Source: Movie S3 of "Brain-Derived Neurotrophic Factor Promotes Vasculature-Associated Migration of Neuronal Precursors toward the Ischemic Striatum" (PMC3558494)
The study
The authors block the left middle cerebral artery of adult C57BL/6 mice for 1 h to cause a stroke in the striatum. They study newborn neurons (neuroblasts) from the subventricular zone (SVZ) that enter the injured striatum, and test the role of the secreted factor BDNF by adding it, or a scavenger of it, to living brain slices.

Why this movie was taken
It is the added-BDNF example. Cells were labelled with GFP (green) by injecting GFP-encoding virus into the SVZ 3 to 7 days before the stroke. Acute 250 µm sagittal slices were cut 2 to 3 weeks after it and filmed by wide-field fluorescence at 31–33 °C, one z-stack every 30 s for 2 h. Single panel. The first hour is in control solution (ACSF); BDNF (10 ng/ml) is in the bath from 60 to 120 min, and a "BDNF" label is seen in the last frame. The white ball and yellow line are probably overlays from the tracking software (Imaris); the yellow line is already present in the first frame. Blood vessels are not shown. Printed clock 00:00:30 to 01:59:30; scale bar 5 µm.

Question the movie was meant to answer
Does the movement of a neuroblast in the injured striatum differ between control solution and BDNF, and if so, how?

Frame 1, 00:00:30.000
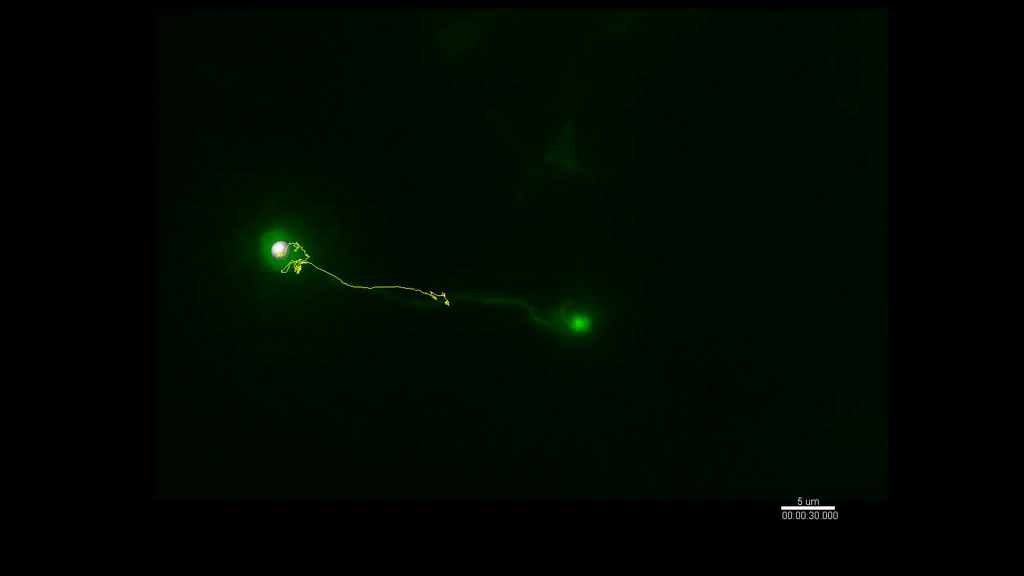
The labelled cell is a neuroblast, a newborn neuron from the SVZ lineage that took up the GFP virus before the stroke and now sits in the injured striatum. In other work, such cells move in jumps: a leading process explores and anchors, the centrosome and a cytoplasmic swelling advance into it, and microtubule motors and rear actomyosin contraction then bring the nucleus forward, with pauses between jumps. In healthy brain they travel along blood vessels, where endothelial BDNF can act on neuroblast p75NTR, while astrocytes bind BDNF through TrkB. Vessels and astrocytes are invisible here, so any guidance by them is inferred. The experiment asks whether extra BDNF changes the timing, speed or direction of these steps, using the cell's own first hour as control.

At 30 s the cell is in ACSF. Its soma is compact and round, and a thin, faint process lies on one side, so the cell appears polarised. That process seems to lead to a bright, hooked spot nearly 30 µm away by the scale bar, probably a growth cone, though a second cell cannot be excluded. One frame cannot separate pausing from moving. The track is drawn in advance, so it is not evidence of movement already made.

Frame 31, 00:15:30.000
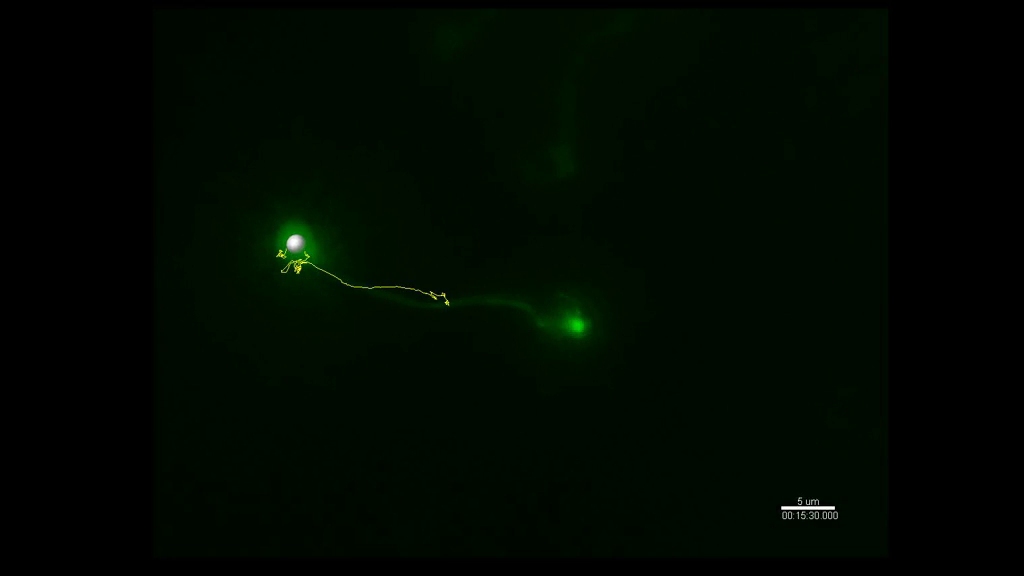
The neuroblast is in a pause in ACSF: its front explores while its nucleus stays almost in place. The bright structure at the end of the process spreads into a fan within about 3 minutes, becomes forked, spreads again and gathers back into a compact spot, but gains no ground. Such rapid remodelling on the end of a continuous thin process strengthens the growth-cone reading and makes a separate cell less likely. Actin assembly and retrograde flow probably drive this cycle, with protrusions sampling the scarred striatum without yet gaining lasting adhesion.

The soma stays round and wobbles, then ends only about 1.5 µm from its start, mostly in the last 5 minutes and partly toward the process. That is too small to call a nuclear jump. The tip of a faint neighbouring GFP process holds its place meanwhile, so slice drift explains little of the shift and the cell body itself probably moved. No swelling is visible ahead of the soma, so growth-cone activity alone is evidently not enough to trigger translocation. This pause belongs to the cell's pre-BDNF baseline.

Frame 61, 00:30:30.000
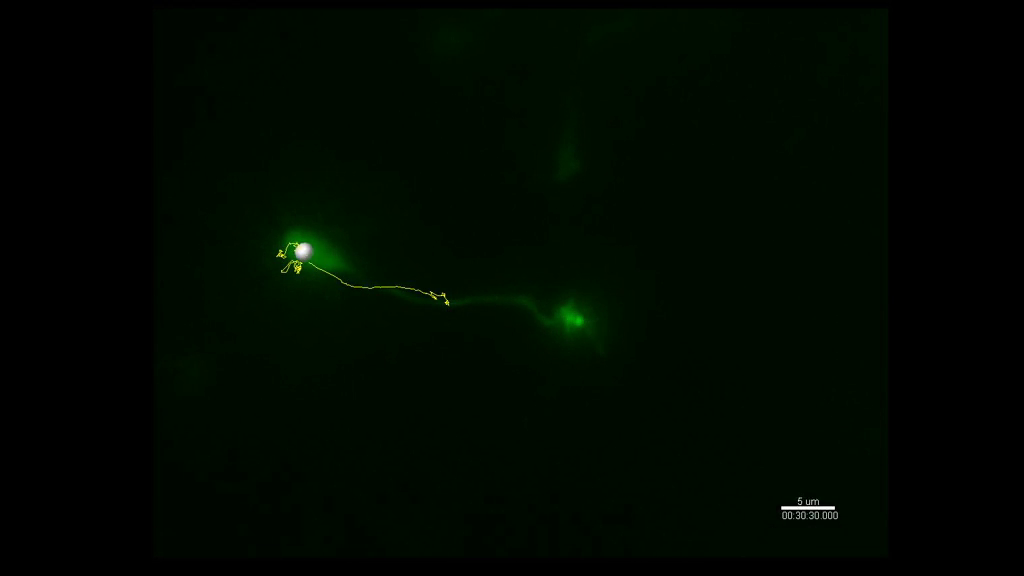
The neuroblast is still in its ACSF pause, but its cell body is now reshaping toward the leading process, as if preparing to move. The round soma starts to taper on that side by about 20 to 23 min. The taper then varies and is strongest at 30 min, when the cell is a teardrop with GFP-filled cytoplasm reaching about 4 µm ahead of the tracked point. That point has advanced only about 1 µm, so the nucleus has probably not jumped. In other migrating neurons, such a dilation receives the centrosome before the nucleus is pulled in. Here the centrosome is unlabelled, so a simple stretch of the soma under tension from the process is also possible.

The growth cone keeps fanning, curls into an arc near 25 min and gathers again, with a thin protrusion now probing beyond it, but its base gains no ground. Probably its adhesion now holds well enough to bear tension. Whatever starts this polarisation, it does not need added BDNF.

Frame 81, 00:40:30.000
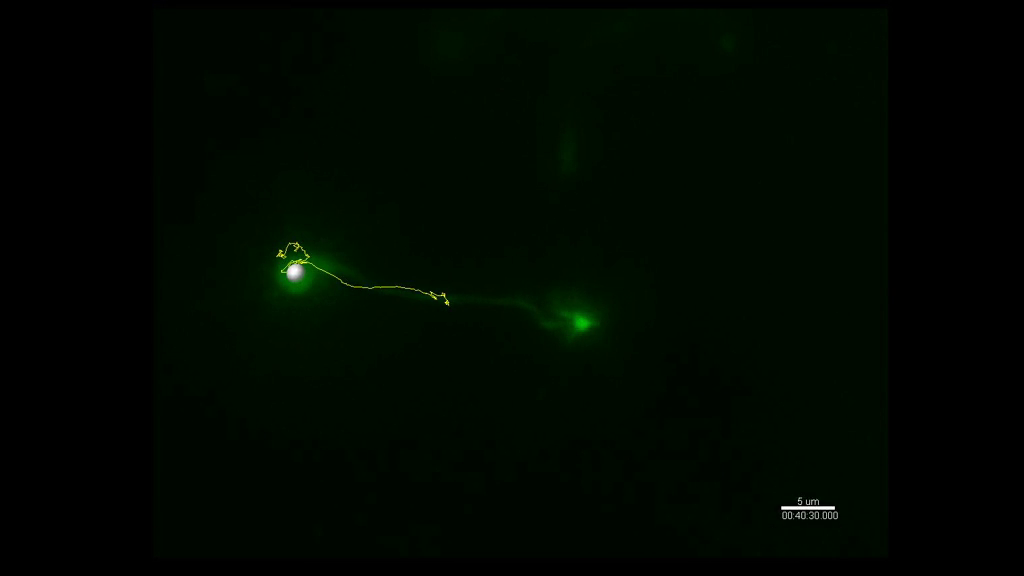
The neuroblast loses its forward polarisation without a nuclear jump, so its ACSF pause continues. The soma keeps its teardrop shape until about 37 min, creeping forward less than 0.5 µm. It then rounds up within about 2 minutes and slips sideways and slightly backward, ending about 2 µm from its 30 min position. A faint streak of cytoplasm remains where the taper was, so the leading process has not collapsed.

The growth cone neither retracts nor follows the soma: it fans out near 37 min, then gathers into a bright tip with short trailing branches, perhaps 1 µm further on. Simple slice drift therefore cannot explain the soma's slip. Probably the pull on the soma, or its grip on surrounding tissue, relaxed near the cell body while the front stayed anchored; cortical contraction or rotation of the soma could look similar. The earlier "preparing to move" reading is weakened: the taper can reverse, so polarising the soma is not enough to commit the cell to a jump.

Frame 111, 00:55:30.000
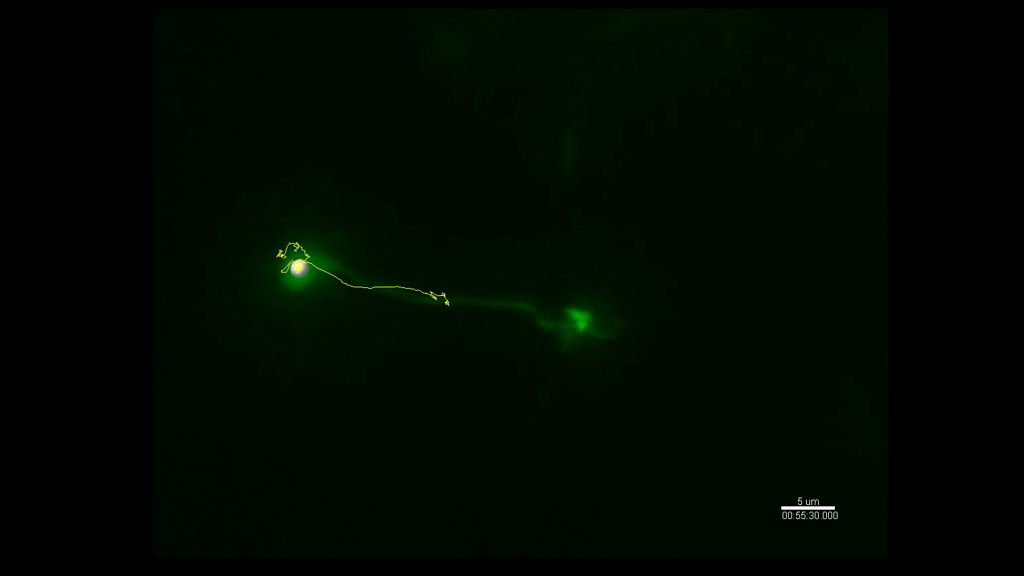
The neuroblast remains paused in ACSF, with an active front and a nearly stationary nucleus. After its earlier slip, the soma recovers roughly half a micrometre toward the leading process by about 45 min and then only jitters. It stays rounded, though the cytoplasmic streak at the base of the process persists, so the cell keeps its polarity without a nuclear jump.

The growth cone fans out, curls into an arc, condenses by 48 min and branches again. By 55 min it sends a faint, thin veil about 4 µm beyond its bright core, which has not advanced. This veil is probably actin-driven exploration not yet filled with cytoplasm or stably attached. The process behind it now looks more continuous and slightly brighter, perhaps because cytoplasm is entering it, although a focus shift could do the same.

Nearly an hour of baseline thus shows a cell that can explore but does not translocate. Because pauses can end spontaneously, a jump after BDNF would need its timing judged cautiously.

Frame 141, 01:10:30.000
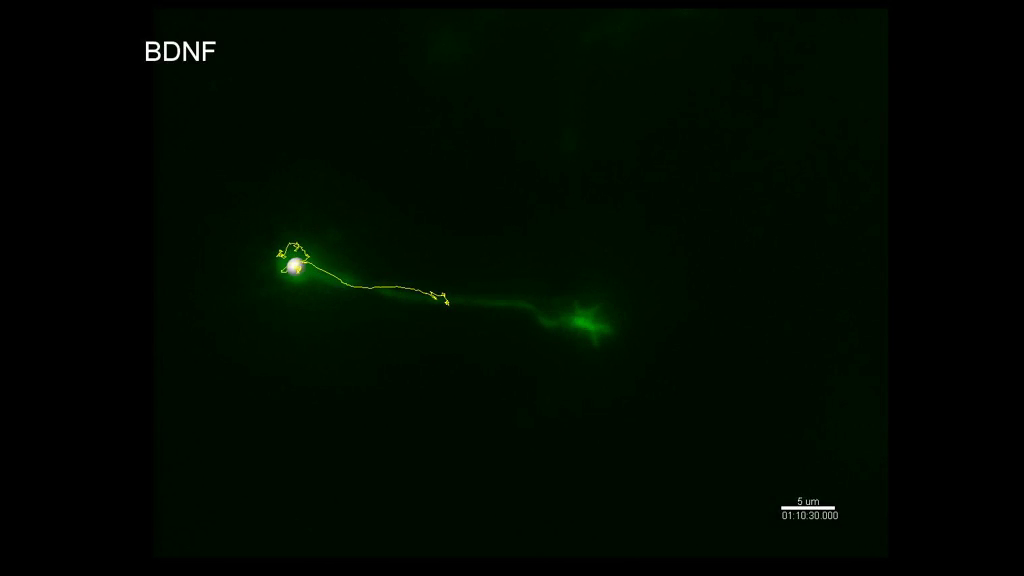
The neuroblast is still paused as it passes from ACSF into BDNF, repeating the polarise-and-relax cycle of its baseline on a larger scale. Cytoplasm tapers into the base of the leading process by 63 min, but by 68 min the soma has rounded up completely and slipped back about 2.5 µm, the tracked point somewhat less. The front does not follow it, so soma and growth cone move about 3 µm apart. Between 69 and 70:30 the soma recovers that distance and tapers forward again, ending within about half a micrometre of its 55:30 position. Changing tension between the attached front and the cell cortex probably drives this rocking.

The growth cone condenses, fans, then narrows into an oblique streak before spreading several short spikes, probably filopodia. Its core is about half a micrometre further on, but it has not passed the earlier veil, which did not become a lasting advance.

The planned switch was at 60 min, yet the BDNF label appears only at 68:30, so the exact exposure is uncertain. The rebound follows the label within a minute or so, but neither the renewed taper nor the spikes can yet be credited to BDNF, since similar changes occurred without it.

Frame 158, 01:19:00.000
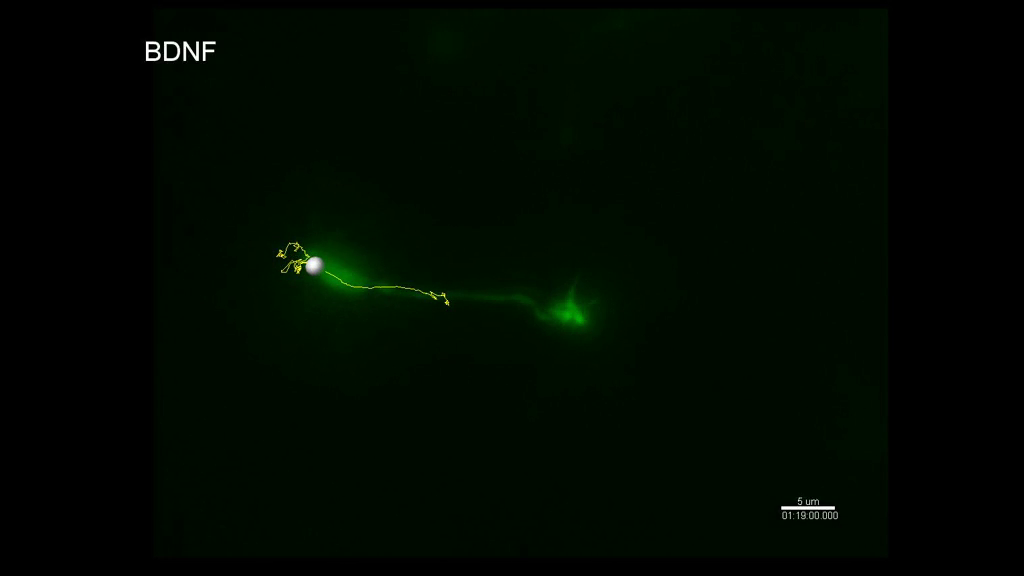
The neuroblast now appears to be leaving its pause: cytoplasm pours into the base of the leading process and the cell body starts to follow. The tracked point creeps forward just under 1 µm by 77:30, then covers about as much again in the last 90 seconds, passing the area where it had jittered. By 79 min most of the somal GFP lies ahead of that point as an elongated mass about 5 µm long, while the old rear has dimmed. This is more than the earlier reversible tapers, and fits a swelling being filled as the nucleus begins to move, probably with help from rear actomyosin contraction, although neither is labelled.

The growth cone keeps remodelling, but its core falls back by 1 to 2 µm, mostly after 76 min. Front and soma thus approach each other, which argues against drift and suggests contraction along the process, with the front's anchorage yielding slightly.

The shift comes roughly 10 minutes after the BDNF label appeared, so the timing fits a BDNF effect, but a spontaneous end to the pause remains possible.

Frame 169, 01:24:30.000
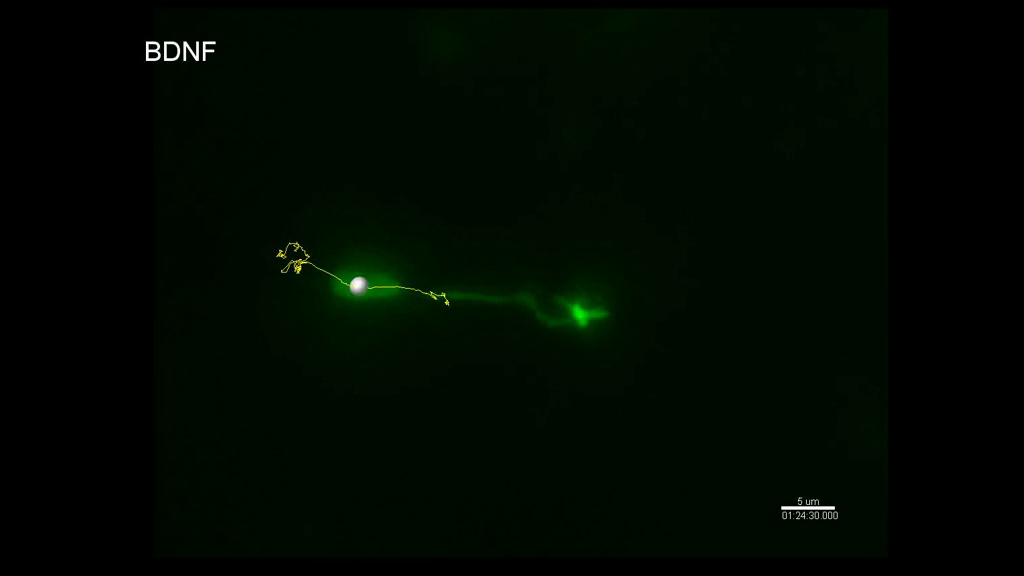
The neuroblast has left its pause: the cell body translocates about 3.5 µm toward its growth cone, which with the filling just before it exceeds any forward shift in the baseline hour. The soma covers roughly 2 µm in the first minute, entering the cytoplasm that had collected ahead of it, and is rounder by 81 min. This confirms that the earlier swelling led to movement. The soma then creeps at about 0.4 µm/min, turning to follow the process and elongating along it again by 84:30. The process several micrometres ahead also brightens after about 83 min, so cytoplasm is probably moving forward for another step.

The growth cone fans, condenses and branches meanwhile, and its core regains about 1 µm. The cell therefore shortens by some 2 µm between soma and front, which argues against drift and indicates an anchored front. Microtubule motors pulling the nucleus and actomyosin pushing from behind probably share the work; GFP cannot separate them.

Movement under BDNF after an hour of stalling fits BDNF promoting escape from pause, though one cell cannot exclude a spontaneous jump.

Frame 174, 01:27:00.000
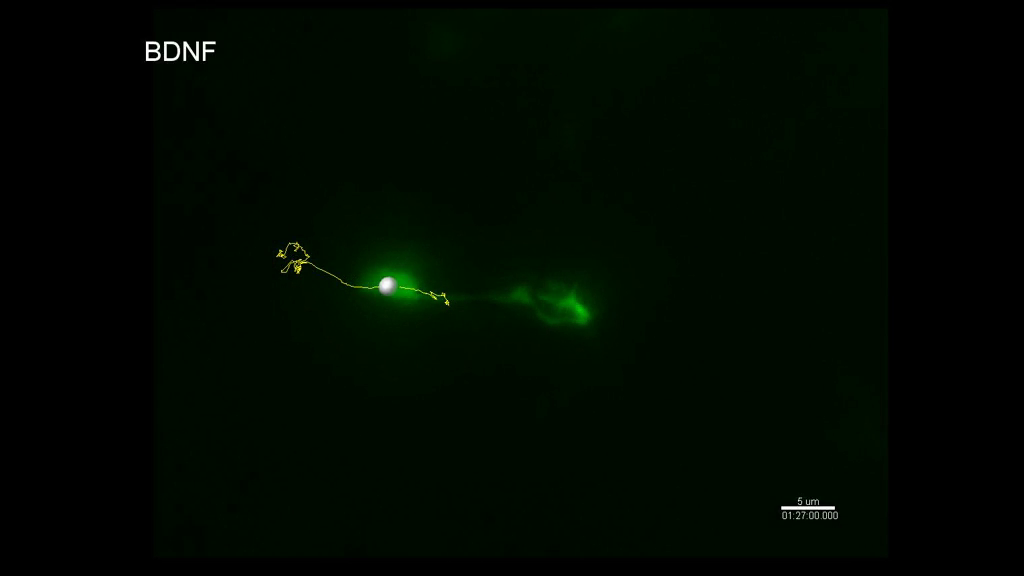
The neuroblast sends cytoplasm ahead along its leading process while its cell body makes a second, faster advance, so its escape from the pause is sustained. A GFP-bright thickening ahead of the soma slides forward about 6 µm between 84:30 and 86:30, faster than the soma, and stops as a small swelling at the fork behind the growth cone. The process it has left thins and dims. A travelling thickening is hard to explain by focus, so cytoplasm is being redistributed. It may carry organelles, perhaps the centrosome, but nothing labels them.

The soma follows by about 2.7 µm in 2.5 minutes, more than twice its preceding rate, and changes from elongated to compact as its rear closes up. The nucleus has probably caught up with the cytoplasm that had stretched ahead of it, which supports the earlier reading of that elongation as preparation for another step. The soma's outline advances steadily at about 1 µm/min; the tracked point is updated only about once a minute, so its apparent bursts and stalls are not real stepping.

The growth cone loses its forward spike and opens into a looped fan, while its core stays nearly in place. The front therefore still seems to serve as an anchor, and the cell shortens again. Contractile and motor forces remain inferred, and the link to BDNF still rests on timing.

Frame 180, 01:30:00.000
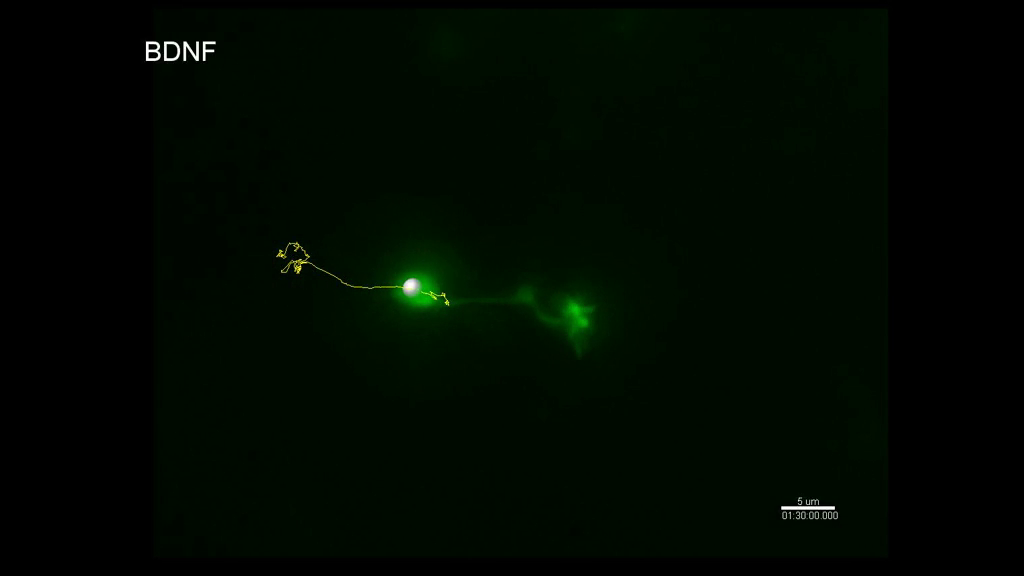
The neuroblast continues its forward run until about 88:30 and then slows sharply, so its escape from the pause alternates between fast and slow phases rather than steady gliding. The soma gains about 2 µm, nearly all within the first 90 seconds, at the same rate of about 1 µm/min as before; this is the end of one run rather than a separate step. The soma's rear moves up further than its front edge, leaving a rounder cell body. That fits nuclear movement driven by rear contraction or by motor pulling, which GFP cannot tell apart.

The swelling behind the growth cone stays in place as the soma approaches, so having travelled there it is now held; it may mark a branch point or a held contact. The process ahead of the soma looks brighter again, so its earlier dimming was reversible. The growth cone's loop opens into spikes, and by 90 min one extends sideways about 3 µm, while its core gains no ground. It is probably sampling another direction without yet steering the cell.

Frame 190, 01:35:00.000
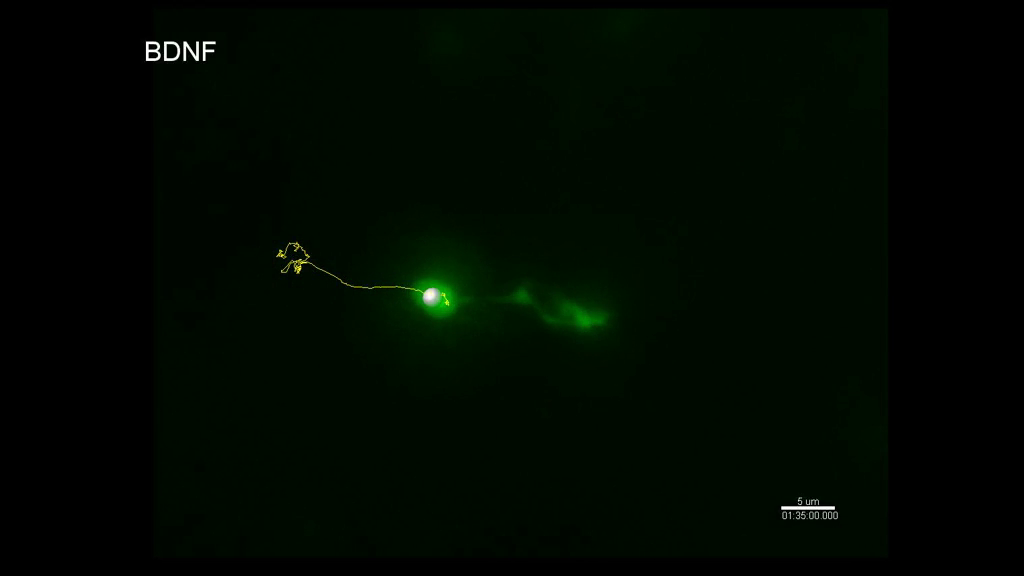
The neuroblast keeps advancing under BDNF, but more slowly: the soma covers about 2 µm in 5 minutes, a creep rather than a jump. The settling suggested at 90 min was therefore only a brief stall. The tracked point gains most of its ground by about 92:30, while the soma lengthens along the process. By 95 min the soma has rounded up again, with its rear drawn forward, repeating the extend-then-compact cycle of the earlier steps on a smaller scale. Rear contraction or motor pulling on the nucleus could explain this.

The swelling behind the growth cone still holds its place, so the process between it and the soma shortens by nearly 2 µm. The sideways spike is withdrawn within a minute without turning the cell. The growth cone then condenses, spreads, opens into a loop and narrows into a forward-pointing streak, its core and tip about 1 µm further on. This small gain may reflect new adhesion ahead, but similar extensions have reversed before.

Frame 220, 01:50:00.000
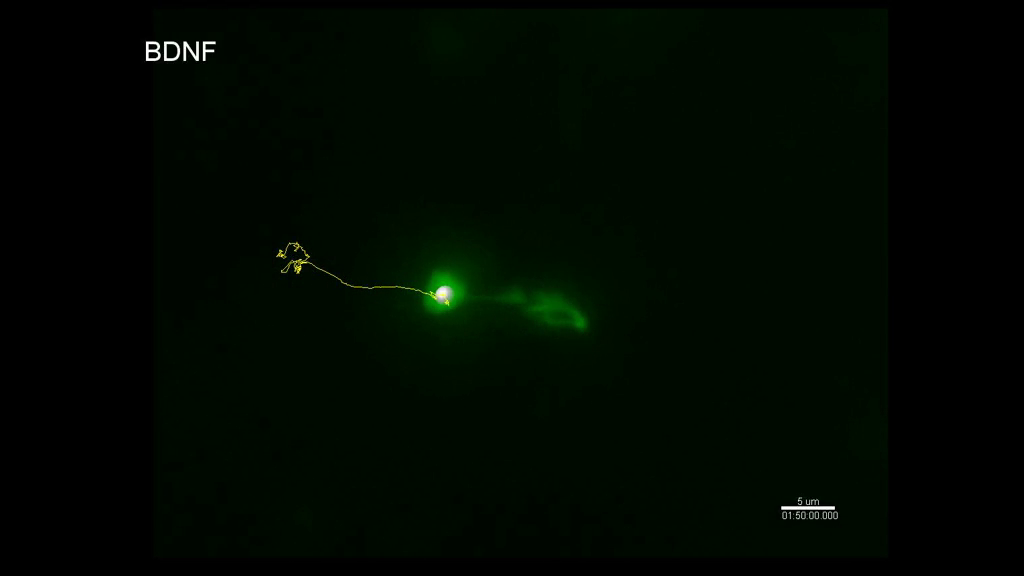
The neuroblast has paused again with BDNF still in the bath, so BDNF does not keep it moving continuously. For about 7 minutes the soma makes no headway and slips slightly back near 100 min. By 105 min it stretches toward the process and the tracked point gains about 0.7 µm, but no jump follows. By 110 min the soma has widened across its axis, with a net gain of only about 1 µm. This resembles the polarise-and-relax cycle of the baseline.

The growth cone stays active: it fans, throws out a sideways lobe near 99 min that is gone within a minute or two, condenses and opens into a long loop. By 109 min the loop stretches until its tip lies slightly beyond its 95 min position, then within a minute the tip falls back about 2 µm. The front can thus still extend but does not hold what it reaches, so neither gain was lasting adhesion. The swelling behind it also shifts back slightly and fades, so that contact or branch point is not permanent.

After steps that advanced the soma while the front gained nothing, the cell has only about 14 µm between soma and tip, roughly half its starting length. Probably the front must extend and re-anchor before another large step is possible, though a waning response or slice deterioration could also slow it.

